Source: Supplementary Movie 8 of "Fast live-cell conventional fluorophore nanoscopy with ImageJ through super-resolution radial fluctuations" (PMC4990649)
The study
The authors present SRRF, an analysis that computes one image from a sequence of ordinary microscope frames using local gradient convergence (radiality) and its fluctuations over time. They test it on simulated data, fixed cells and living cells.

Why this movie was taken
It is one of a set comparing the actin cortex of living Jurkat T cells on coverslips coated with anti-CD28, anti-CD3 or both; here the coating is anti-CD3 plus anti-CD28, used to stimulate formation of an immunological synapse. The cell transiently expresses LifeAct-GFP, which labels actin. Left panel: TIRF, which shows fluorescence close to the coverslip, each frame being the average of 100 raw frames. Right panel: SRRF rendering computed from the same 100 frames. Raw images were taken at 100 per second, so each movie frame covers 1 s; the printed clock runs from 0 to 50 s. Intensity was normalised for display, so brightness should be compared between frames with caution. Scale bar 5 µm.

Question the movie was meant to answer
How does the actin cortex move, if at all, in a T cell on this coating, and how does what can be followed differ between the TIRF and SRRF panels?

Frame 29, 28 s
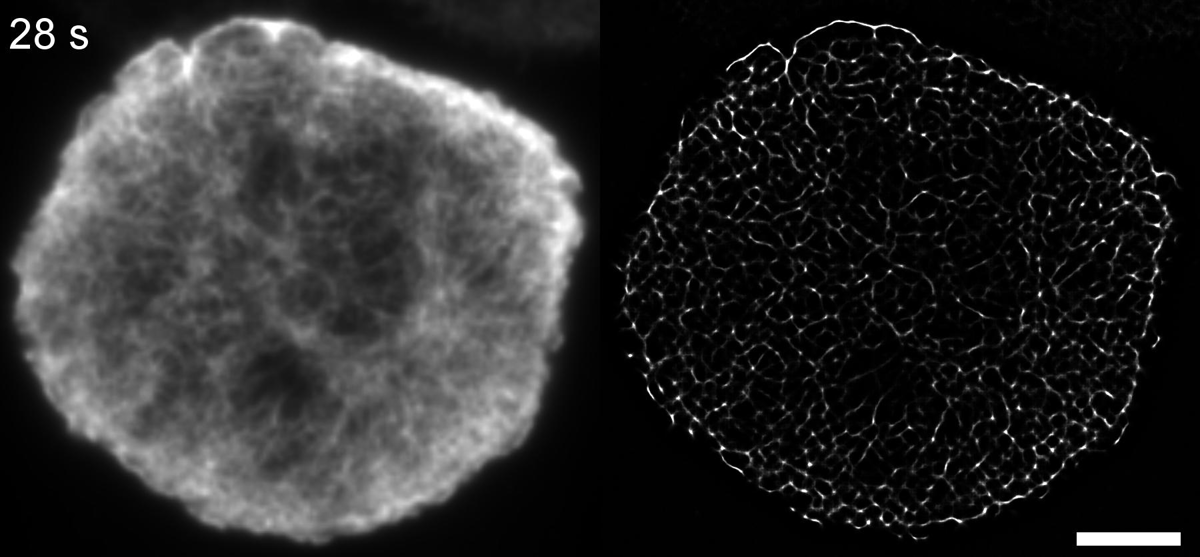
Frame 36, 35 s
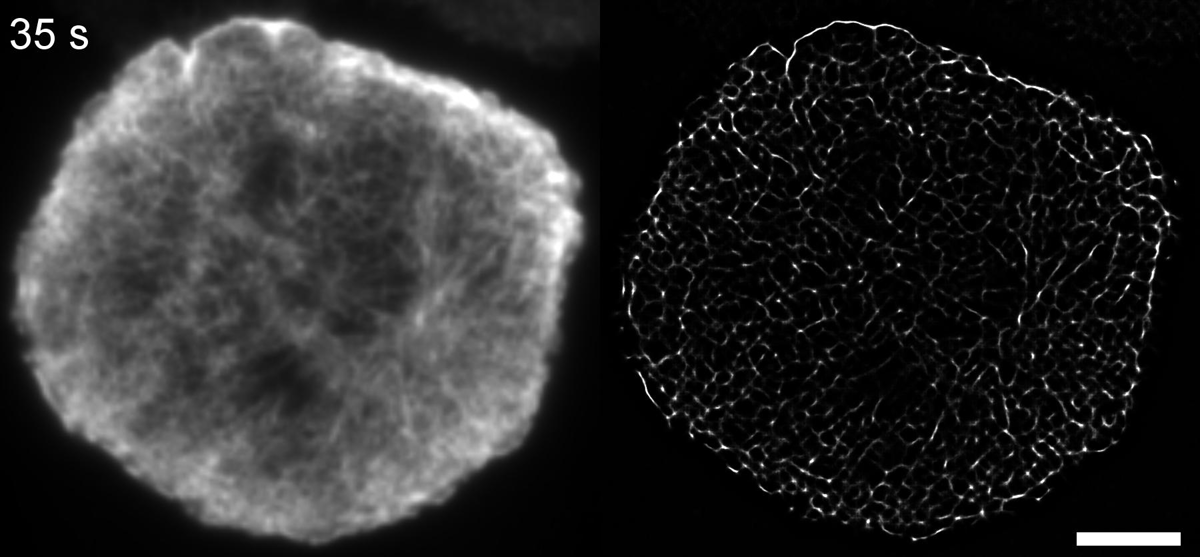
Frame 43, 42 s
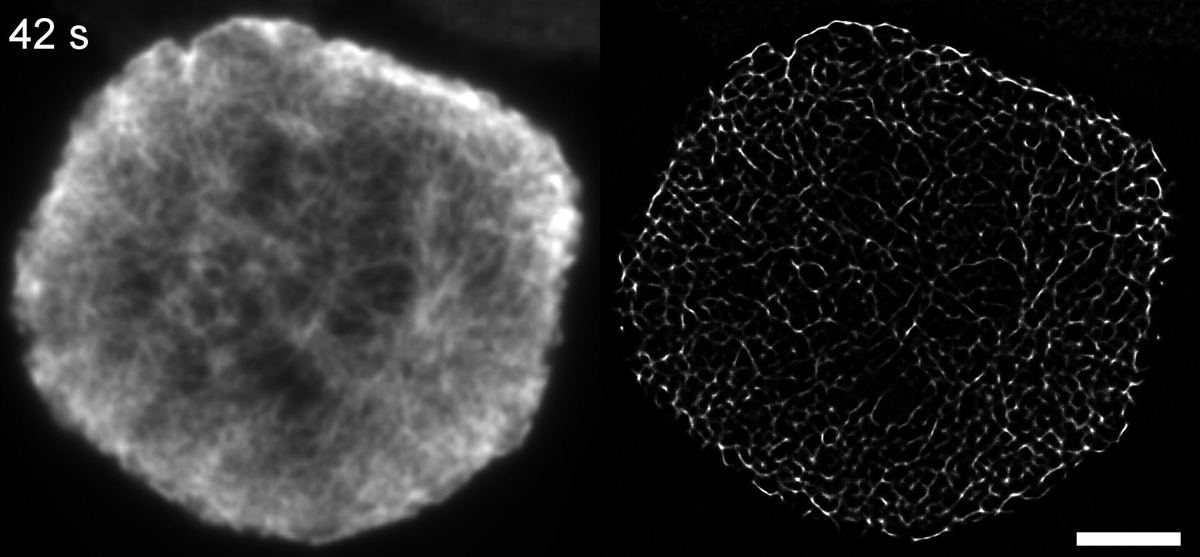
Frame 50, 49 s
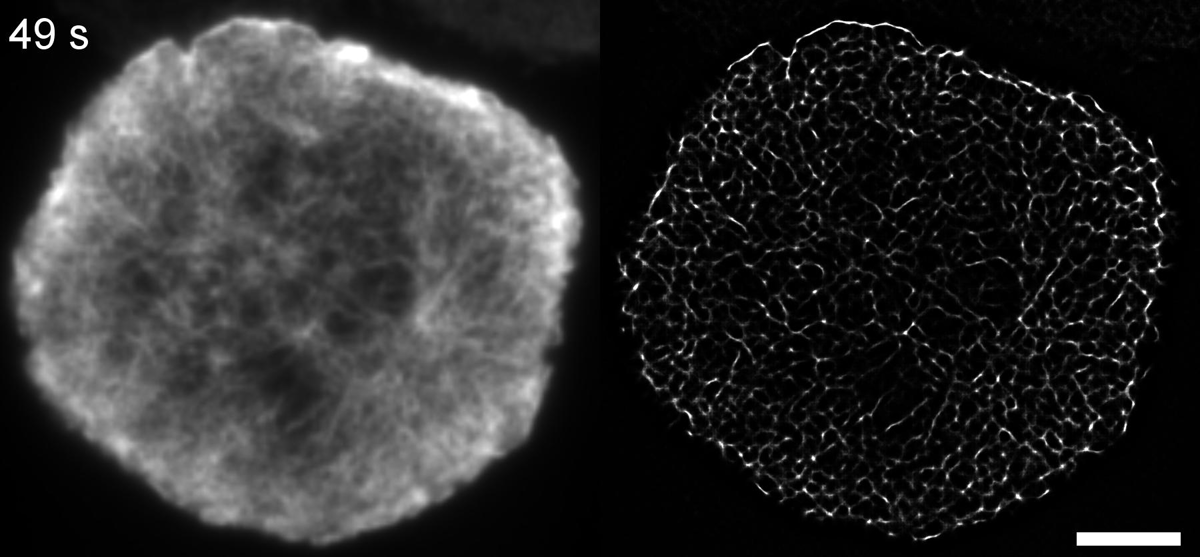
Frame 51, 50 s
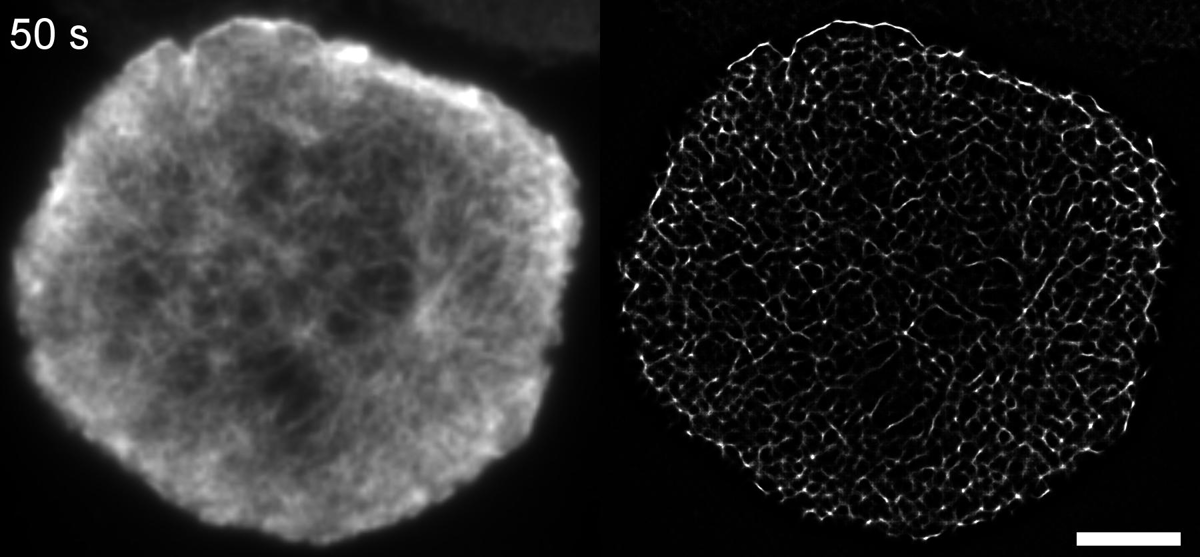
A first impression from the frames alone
A second, short-lived actin aster forms where strands had met in a V earlier. The cortex gathers short strands around a bright star-like focus that is clear at about 44-48 s and softer by 49-50 s. The notes describe only the aster on the other side of the cell at 14-16 s. At almost the same place, two strands met in a V against the gap border from about 4 to 20 s. By eye the two convergence points are within about 1 µm. With the earlier aster and the later bundles, this suggests that actin-poor regions have preferred points on their borders where filaments repeatedly converge. In other cells, myosin II minifilaments or Arp2/3-formin nodes can build such asters. A receptor microcluster or membrane anchor holding the site is a guess.

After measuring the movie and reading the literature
A lasting actin junction, not a returning aster
In one stimulated T cell, the star-like actin spot seen late in the movie forms on a junction of the actin mesh that had been there for almost the whole 50 seconds, so the movie does not show stars repeatedly re-forming at a special site.

Against the finding first: the test it needs, that asters return to fixed sites more often than expected, came out negative once matched, on small numbers. Bright nodes that dimmed for six seconds returned in 7 of 38 cases, what never-bright nodes of equal residual brightness give. The unmatched test had been positive in three movies (10/29, 4/11, 6/14 against 8%), but slow decay explains that. The matched test was not run in the other movies. The molecular tests cannot be run without labels.

The star itself is real. In frames 42-51 a focus with several thin arms sits on the bridge between the two central gaps, in TIRF and SRRF. It is 2.7 times as bright as the median node in frames 44-49 against 2.2 earlier, with more arms. The earlier V lay within about 0.6 um.

It is not a wholly new event. The junction is among the brightest tenth of nodes in 45 of 51 frames, kymographs show a continuous band, and it is brightest in the last two frames. What is new is a second bright end, about 0.55 um away, that becomes distinct around frame 41, peaks at frames 44-46 and fades by frame 51. This explains why the reader saw a short-lived star.

Some measurements cut against calling this routine. The recovery after a dip at frames 38-42 is in the 99th percentile of 166 nodes, though the rise over the earlier average is only in the 84th. The site's persistence exceeds 99.6% of node detections. Late local assembly of actin is therefore a live rival. But inflow around the site is 0.06 um/min, less than at 10 of 12 random nodes, so no gathering of strands was measured. The convergence score is no higher in frames 42-51 than in 22-41, and it cannot separate a star from a straight ridge. Persistent sites do not favour gap borders: 0 of 17 lie within 1 um of the darkest areas against 26% of nodes, weak evidence because bright sites avoid dark areas.

Best account: one long-lived junction of the central actin mesh, in one cell, that brightens and gains arms late. Mesh turnover as the cause is inference; myosin, Arp2/3 or a receptor anchor is untested.

The source paper does not discuss it. The nearest paper opened, PMC6898998, describes the ramified network in live Jurkat synapses; nodes (PMC5708734) and stars and asters (PMC5316839) are known elsewhere. WASP-dependent foci were not detected in Jurkat cells (PMC4355629). What is left is the history of one junction.

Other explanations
1) Late local actin assembly or contraction making a real, short-lived star on the old node (about 22%). FOR: the new end at x 315, y 324 rises and falls in about 10 s; recovery after the dip in the 99th percentile; more arms. AGAINST: no inflow at the site; old node already there. No myosin, Arp2/3 or formin marker.
2) Preferred gap-border points where asters repeatedly form (about 5%). FOR: strong nodes are re-found within 0.5 um after 40 s in 21-26% of cases against 7-8%; unmatched return after >=6 s absence 10/29 against 8%, and 4/11 and 6/14 in Movies 7 and 6. AGAINST: matched for residual brightness, return is 7/38 (0.18), equal to the about 0.18 expected from never-strong nodes (my bin weighting), though bins are small; 0 of 17 persistent sites lie within 1 um of the darkest gap areas, against 26% of all nodes (bright sites avoid dark areas by construction, so this is weak evidence). The matched test was not run in Movies 6 and 7.
3) SRRF rendering artefact (about 2%). FOR: methods disagree on this dataset (Supplementary Fig. 12). AGAINST: focus is plain in averaged TIRF.
4) Fixed camera or light pattern (about 1%). AGAINST: the right-hand site moves from x 435 to 420.
5) Receptor microcluster or membrane anchor: untestable here, no label.

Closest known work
Nearest: PMC6898998 (passages opened): live Jurkat and primary T cells have a lamellipodium, a lamellum and a ramified actin network; foci only in primary cells. Same: actin mesh in the Jurkat synapse. Differs: no timing of single junctions in the passages read.
PMC5708734 (passages opened): actin clusters acting as nodes of a fine mesh in living NRK cells, Arp2/3-dependent and moving along the mesh. Same: bright node with linked strands. Differs: cell type, smaller and mobile nodes.
PMC5316839 (passages opened): vortices, stars and asters in living HeLa cells, Arp2/3-driven; Arp2/3 dwell at asters 20 +/- 10 s in control. Same: star shape. Differs: cell type, adhesion and drug series.
PMC4355629 (passages opened): WASP-dependent foci at receptor microclusters in primary T cells, not detected in Jurkat. Weighs against a microcluster focus.
PMC13371924 (passages opened): ramified actin in activated Jurkat cells.
PMC6171965 (abstract only): modelled actomyosin asters.
Left as new: only the 51-frame history of one junction, which is description, not a new kind of event.

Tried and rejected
Radial-convergence score: a straight ridge scores as high as an aster, so only supporting evidence (a check failed on a library argument). TIRF arm count: too blurred, 0.1% of nodes reach 5 arms. Unmatched recurrence test: positive in three movies but confounded by slow decay; matched test in the main movie removed the excess. Local flow: recovered 1.25 and 0.76 px for a true shift of 1.3 and 0.7 px; interior drift mostly 0.1-0.6 um/min; small-window inflow test found nothing at the site, but it was not checked on a synthetic contraction. Alternative right-hand location: also persistent, top 10% in 46 of 51 frames by my count of a check. My first draft said many nodes last as long and that the site is ordinary in this; a check shows its persistence is exceptional, so that is withdrawn.

